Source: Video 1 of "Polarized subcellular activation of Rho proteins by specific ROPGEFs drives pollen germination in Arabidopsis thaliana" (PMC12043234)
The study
The authors ask which ROPGEFs, proteins that switch on the small GTPases called ROPs, take part in pollen germination, the step in which a dormant pollen grain forms a tip-growing pollen tube. They film tagged ROPGEFs in living pollen of Arabidopsis thaliana and test mutants.

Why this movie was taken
It is part of the basic description of where each pollen-expressed ROPGEF is located. Pollen was placed in vitro on solid germination medium containing 24-epibrassinolide. The grain carries GEF8 fused at its N-terminus to the yellow fluorescent protein mCitrine, under GEF8's own promoter (label: Gef8p::mCit-GEF8). Yellow shows where the tagged GEF8 is; brighter means more of it. The plant background is not stated for this movie. Single panel, confocal microscope, one frame every 30 s. The printed clock runs from -15.0 to 5.0 min, counted from a reference frame the authors chose afterwards. Scale bar 10 µm.

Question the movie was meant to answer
How is GEF8 distributed in the pollen grain over time, and does its distribution change?

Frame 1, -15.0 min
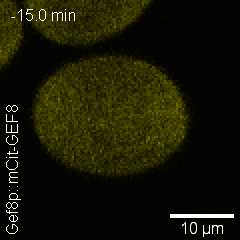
The mature Arabidopsis pollen grain is a large vegetative cell that encloses two sperm cells and is wrapped in a tough wall. To germinate, it must choose one site on its surface, direct secretion there, break through the wall and grow a tube. In work on pollen tubes and other polarised plant cells, ROP GTPases mark such a plasma-membrane domain. Active, GTP-bound ROPs organise actin, calcium signals and exocytosis, and ROPGEFs such as GEF8 activate them by promoting exchange of GDP for GTP through their PRONE domain. Where a GEF sits therefore helps decide where ROP signalling can start. The experiment asks whether GEF8 stays dispersed in the grain or gathers somewhere as germination approaches.

At this point the grain shows no sign of polarity. mCit-GEF8 fills the cytoplasm almost evenly, with no bright rim or cap at the cell edge, so most of it is probably a soluble or loosely associated pool. The slightly dimmer interior patches may be organelles, vacuoles or nuclei that exclude the protein, though at this signal level the pixel-to-pixel grain is mostly detector noise. The plump ovoid, about 24 by 19 µm, fits a grain that has already hydrated, and no tube has emerged. The neighbouring grains show the same diffuse GEF8.

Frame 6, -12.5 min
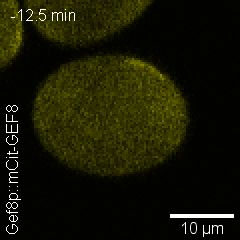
The grain has broken its symmetry: GEF8 gathers at one stretch of the cell periphery and then starts to let go. A faint thickening of mCit-GEF8 at -14.5 min becomes a distinct arc by -14.0 min, peaks at -13.5 to -13.0 min over about 10 µm of edge, and has lost roughly a third of its strength by -12.5 min, always at nearly the same place. So this is a pulse of recruitment rather than a cap being built.

Appearance within about a minute, with no visible loss from the cytoplasm as a whole, suggests that a small part of the existing pool is being captured at the plasma membrane. In pollen tubes the receptor-like kinase PRK2 binds the C-terminus of RopGEF12 [PMC3871813], and a similar anchor could act here, perhaps reinforced by ROP feedback; neither is visible in this movie. As the arc starts to fade, the cytoplasm beneath it begins to brighten.

The left neighbour develops an edge enrichment of its own from -14.0 min, while the upper neighbour does not. The unchanged outline of this grain and the quiet third grain argue against a simple focus shift. No tube has emerged, so whether the arc marks the germination site remains open.

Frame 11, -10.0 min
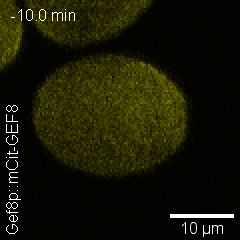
GEF8 polarity moves from the membrane into the cytoplasm. The arc falls to about a quarter to a third of its peak by -12.0 to -11.5 min and then stays weak on the same stretch of edge, flickering near the noise, with a thin line visible again at -10.5 min. Over the same minute or so mCit-GEF8 brightens in the cytoplasm on the arc's side: that side was about 1.2 times as bright as the opposite half at -12.5 min and is about 1.4 to 1.5 times as bright from -11.5 min onward.

Release from the arc could feed this zone, but in this plane the cytoplasm gains about three times what the arc held, while the opposite half dims. Most of it therefore probably comes from GEF8-rich cytoplasm collecting here, perhaps with vesicles, or from organelles that exclude the protein moving away; without a free fluorescent reference these cannot be separated. The grain's outline is unchanged, so polarity is still only molecular.

The left neighbour's edge enrichment peaks at about -12.0 min, roughly a minute after this grain's, and then declines too. Two grains pulsing almost together might share a trigger, or it might be chance.

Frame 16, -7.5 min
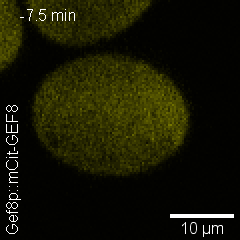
GEF8's weak membrane domain slides along the periphery toward the narrow end of the grain and then dissolves. The mCit-GEF8 arc lies on the shoulder at -9.5 min, close to the pole at -9.0 min and at the pole at -8.5 min; from -8.0 min the edge there is no brighter than the cytoplasm beneath it.

The cell contents turn slightly in the same sense, since a GEF8-excluding spot near the far end and the bright cytoplasmic zone both shift by about 10 degrees. The arc travels about 50 degrees around the grain, so turning explains only a small part, though rolling or focus drift might contribute. More probably, GEF8 is lost from one flank and recruited on the other. In mating budding yeast, polarity sites move along the membrane before they align with a partner [PMC9027094]; comparable ROP feedback here is a guess.

The cytoplasmic bias follows the arc and outlasts it, with a broad GEF8-rich zone now behind the pole and a dimmer opposite end. No bulge or tube has formed.

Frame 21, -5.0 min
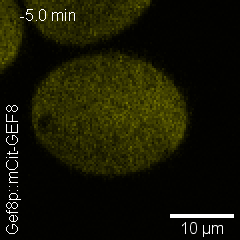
GEF8 is no longer held detectably at the membrane, although the grain keeps its overall polarity. At the narrow pole the edge is no brighter than the cytoplasm behind it, where a broad GEF8-rich zone persists about 1.5 times as bright as the opposite end. Either few GEF8 molecules are bound at once and exchange quickly, or a patch has left the focal plane. No bulge has formed, so GEF8 has not committed to a stable cap in this view.

At the opposite end, a compartment about 2 µm wide that excludes GEF8 has become distinct, probably a small vacuole or other organelle. It travels about 3 µm along the periphery to the far pole and slows there, consistent with active cytoplasmic movement. In Arabidopsis pollen a vacuole is known to arise opposite the germination site [PMC4404733]. The movement has the same rotational sense as the earlier arc shift, so the contents may be turning slowly inside the wall, or the whole grain may roll a little. At the far end, the grain's edge has begun to move outward by about 0.3 µm.

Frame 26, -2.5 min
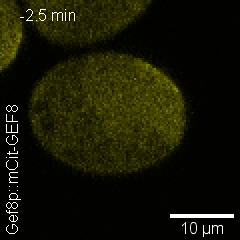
GEF8 is being recruited to the plasma membrane again, on the shoulder beside the narrow pole. Until -3.5 min the edge carries no clear enrichment; mCit-GEF8 then forms a faint arc at -3.0 min that sharpens by -2.5 min, about half as strong as the first arc and in the same place, while the pole itself stays weak. So the shoulder site may have kept some memory, perhaps a lasting membrane anchor or ROP feedback.

Rotation does not explain the return: the GEF8-excluding compartment at the far end creeps on in its earlier sense until about -3.0 min and is then joined by a second one, which would carry the shoulder's contents toward the pole, not away from it. The left neighbour shows a new edge enrichment from -3.0 min too, its second pulse to coincide with one in this grain, while the upper neighbour again does not. A shared trigger is possible; two coincidences cannot prove it.

The grain also swells slightly: its far end has moved outward by about 0.8 µm and its sectional area has grown by roughly 3%, probably by water uptake, though a small roll or focus change could mimic this. With no bulge yet, I cannot tell whether this arc will stabilise.

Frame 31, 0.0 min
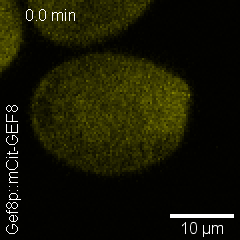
The grain has begun to germinate: its wall yields and a blunt bulge pushes out between the shoulder and the narrow pole. The edge there creeps outward by about 0.5 µm over the two minutes before, then jumps nearly 1 µm between -0.5 and 0.0 min. It emerges at the poleward end of the last GEF8 arc, so the wandering domain did foreshadow the germination site, though only approximately. The sudden step suggests turgor pressing out a locally weakened wall, probably after targeted secretion that local ROP activation could have promoted; neither is visible here. The rest of the grain, slightly swollen before, draws in by 1-2% in area, as if pressure were being released.

GEF8 did not stay as a membrane arc. The arc is halved by -2.0 min, at background by -1.0 min and does not re-form, while the GEF8-rich cytoplasm narrows toward the pole and brightens modestly just behind the future bulge by -0.5 min. At 0.0 min mCit-GEF8 fills the bulge and the cytoplasm behind it without a distinct rim. GEF8 may be leaving the membrane as growth starts, or organelle-poor cytoplasm may be gathering at the exit site. The authors probably set time zero by this bulge.

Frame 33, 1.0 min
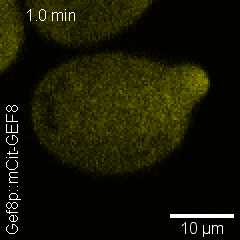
The bulge has become a short pollen tube, and GEF8 now concentrates at its growing end. Growth comes as a burst: the tip advances nearly 3 µm between 0.0 and 0.5 min, then only about 0.6 µm by 1.0 min, while the dome widens slightly. Turgor probably drove the surge through newly yielded wall, with stretching and fresh wall deposition then restraining it; a tip partly leaving the focal plane could exaggerate the slowdown.

mCit-GEF8 brightens in the outermost 2-3 µm at 0.5 min and spreads through the dome by 1.0 min, as the GEF8-rich cytoplasm behind the narrow pole dims. That pool has probably moved into the tube. Without a free fluorescent reference, bulk inflow of organelle-poor cytoplasm cannot be separated from selective GEF8 retention. No sharp membrane rim is resolved, so the apical enrichment appears largely cytoplasmic, though membrane-bound GEF8 may be hidden within it.

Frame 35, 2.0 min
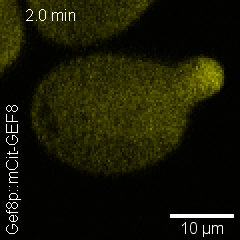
The grain has moved from its first burst into continuing tip growth, and GEF8 travels with the growing end. The tip advances about 1.6 µm by 1.5 min and about 1 µm by 2.0 min, so the slowdown at 1.0 min was brief, or partly a focus effect, but growth is uneven. At an average near 2.5 µm/min, with a dome near 6 µm wide and a neck now clear of the grain, it probably reflects secretion adding wall at the apex as turgor stretches it.

mCit-GEF8 brightens further in the last 4-5 µm and fades through the shank toward grain level. Freely diffusing protein should even out across this distance within seconds, so the lasting gradient suggests that GEF8 is held there, perhaps on vesicles or membranes, or that the apical cytoplasm contains fewer excluding organelles, as in the clear zone of other pollen tubes. A sharp membrane rim is still missing. The dark, GEF8-excluding compartments stay at the far end of the grain.

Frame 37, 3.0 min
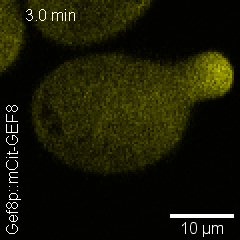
The young tube is now spending part of its expansion on girth: over this minute the tip advances only about 1.5 µm, about 0.9 µm and then 0.6 µm, while the dome broadens from roughly 6 to 7 µm and bulges beyond its neck. Extension has thus slowed in each half-minute since 1.5 min. Volume gain may have fallen less than tip speed, suggesting that new, soft wall is yielding over a broad cap before the flanks stiffen. In other Arabidopsis pollen a rounded bulge also precedes rapid tip growth [PMC4404733]. A tube shifting toward its mid-plane in the optical section could also look wider.

mCit-GEF8 brightens in the dome by 2.5 min and then holds, strongest in the outer 3-4 µm at 3.0 min, with a gradual fall toward the neck. GEF8's apical pool thus keeps up with dilution by growth, through continued delivery or retention. It fills the apical cytoplasm rather than forming a resolved membrane cap, so local ROP activation there remains an inference.

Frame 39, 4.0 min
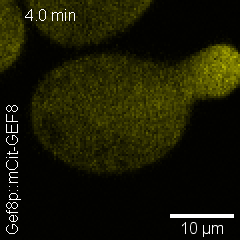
The tube keeps growing and is still widening at its end, while GEF8 becomes more evenly spread through the dome. The dome broadens by a little over 0.5 µm, to about 7.6 µm. The apex advances about 0.8 µm by 3.5 min, then leaves the field by 4.0 min, so tip speed can no longer be measured. The neck widens little, so new wall is probably still yielding mainly near the apex. The grain body has slowly shrunk since the bulge appeared, by about 3% in sectional area, so its own contents probably supply part of the tube's volume, with water uptake adding the rest.

mCit-GEF8 remains strongest in the outer dome at 3.5 min. By 4.0 min the visible dome is slightly dimmer and its gradient shallower, though still well above the grain. Apical growth may now be diluting GEF8 faster than it is delivered or retained; a focus change, or the brightest zone leaving view, could also contribute. No membrane rim is resolved. The GEF8-excluding compartments at the far end become less distinct and start to drift back along the periphery.

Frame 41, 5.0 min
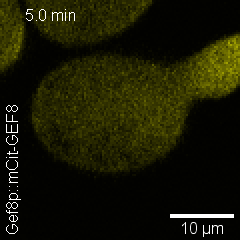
The tube is elongating rather than simply swelling. Its upper flank straightens and runs out of view, while the visible width stays near 7.7 µm, so the broad dome is giving way to a more parallel-sided shank. New wall is probably still being added at the hidden apex while the older flanks stiffen. The grain's slow shrinkage continues: its flank below the tube has drawn in by about 0.4 µm since the bulge appeared, so some of its contents may be supplying the tube, although slight focus drift could do the same.

GEF8 apparently moves outward with the growing end: mCit-GEF8 is strong in the outermost visible tube at 4.5 min, and by 5.0 min the same stretch has dimmed as the apex moves on. This weakens my suggestion at 4.0 min that growth was diluting the apical pool, though with the apex out of view it does not rule it out. The grain has dimmed by about 12% since the bulge appeared while the upper neighbour has not, so GEF8 is probably leaving it for the tube rather than bleaching.

Across the movie, GEF8 goes from diffuse, to a pulsing, shifting peripheral domain, to enrichment in the emerging tube. The patch precedes the bulge, but this movie alone cannot show that GEF8 causes germination.

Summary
A hydrated pollen grain must choose one exit site, weaken its wall there and drive out a tube by turgor and secretion. In other work, ROPGEFs switch on the ROP GTPases that organise such sites; this movie shows only where GEF8 is. At -15.0 min GEF8 fills the cytoplasm almost evenly. By -14.0 min some gathers in an arc at the grain's edge, probably captured at the plasma membrane; it peaks at -13.5 to -13.0 min. As the arc fades, the cytoplasm on its side brightens to about 1.4-1.5 times the opposite side by -11.5 min. The weak arc slides to the narrow pole by -8.5 min, dissolves, and re-forms at half strength on the shoulder at -3.0 to -2.5 min, while the grain swells slightly. It is gone by -1.0 min. At 0.0 min a bulge breaks out at the poleward end of that arc. The tube surges, slows and resumes growth (about 2.5 µm/min from 1.0 to 2.0 min), then widens to about 7.7 µm. GEF8 stays enriched in its outer part as the grain dims and shrinks by a few per cent, through 5.0 min.

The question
GEF8's distribution clearly changes: it is diffuse at -15.0 min, pulses at the periphery from -14.0 min, is biased to the future exit side from about -12.5 min, then concentrates in the tube (2.0 and 5.0 min). The movie answers the descriptive question clearly for the overall redistribution, but only partly for the membrane pool. The first arc (-13.5 min) is strong; those at -9.5 and -2.5 min are weaker, and one confocal plane cannot exclude focus changes or slight rolling. Without a membrane marker or free fluorescent reference, binding, vesicle association and bulk cytoplasmic inflow remain unseparated. In the study's movie of GEF8 without its C-terminus, I saw no comparable arc, yet the exit-side cytoplasm and the dome still brighten (dome about 2 times the grain, against 3 here). So the cytoplasmic part may not depend on membrane capture. One grain of each shows neither how typical this is nor whether GEF8 is required.

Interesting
1. The left neighbour shows two edge pulses of GEF8, peaking near -12.0 and -2.0 min, each within about a minute or so of this grain's, while the upper neighbour stays quiet. Grains might respond to a shared cue, or this may be chance or a subtle focus effect. Confidence is fairly high for the pulses, low for coupling. Volumetric imaging of many grains, isolated and crowded, would test it.

2. The GEF8 domain seems to move before the exit site is fixed: the arc shifts about 50 degrees while the contents turn about 10. ROP feedback may let competing sites be explored. Confidence is moderate for the shift, low for the cause. An active-ROP sensor with a wall marker, imaged in three dimensions, would test it.

3. The membrane arc is gone at least a minute before the bulge's main step, and no sharp rim is resolved in the tube. GEF8 might initiate polarity and then hand over to other ROPGEFs. Confidence is moderate for the loss, low for the handover. Two-colour imaging of GEF8 with other ROPGEFs and a membrane marker, plus FRAP, would test it.

4. A GEF8-rich cytoplasmic zone forms some 12 min before emergence and apparently enters the tube, while GEF8-excluding compartments collect at the far end. In other Arabidopsis pollen, vesicles marked by ARO1 gather transiently under the future exit site minutes before germination, and a vacuole arises opposite it [PMC4404733]. GEF8 may travel with such vesicles. Confidence is fairly high for the asymmetry, low for its cause. Free mCherry, vesicle and vacuole markers and latrunculin B would test it.

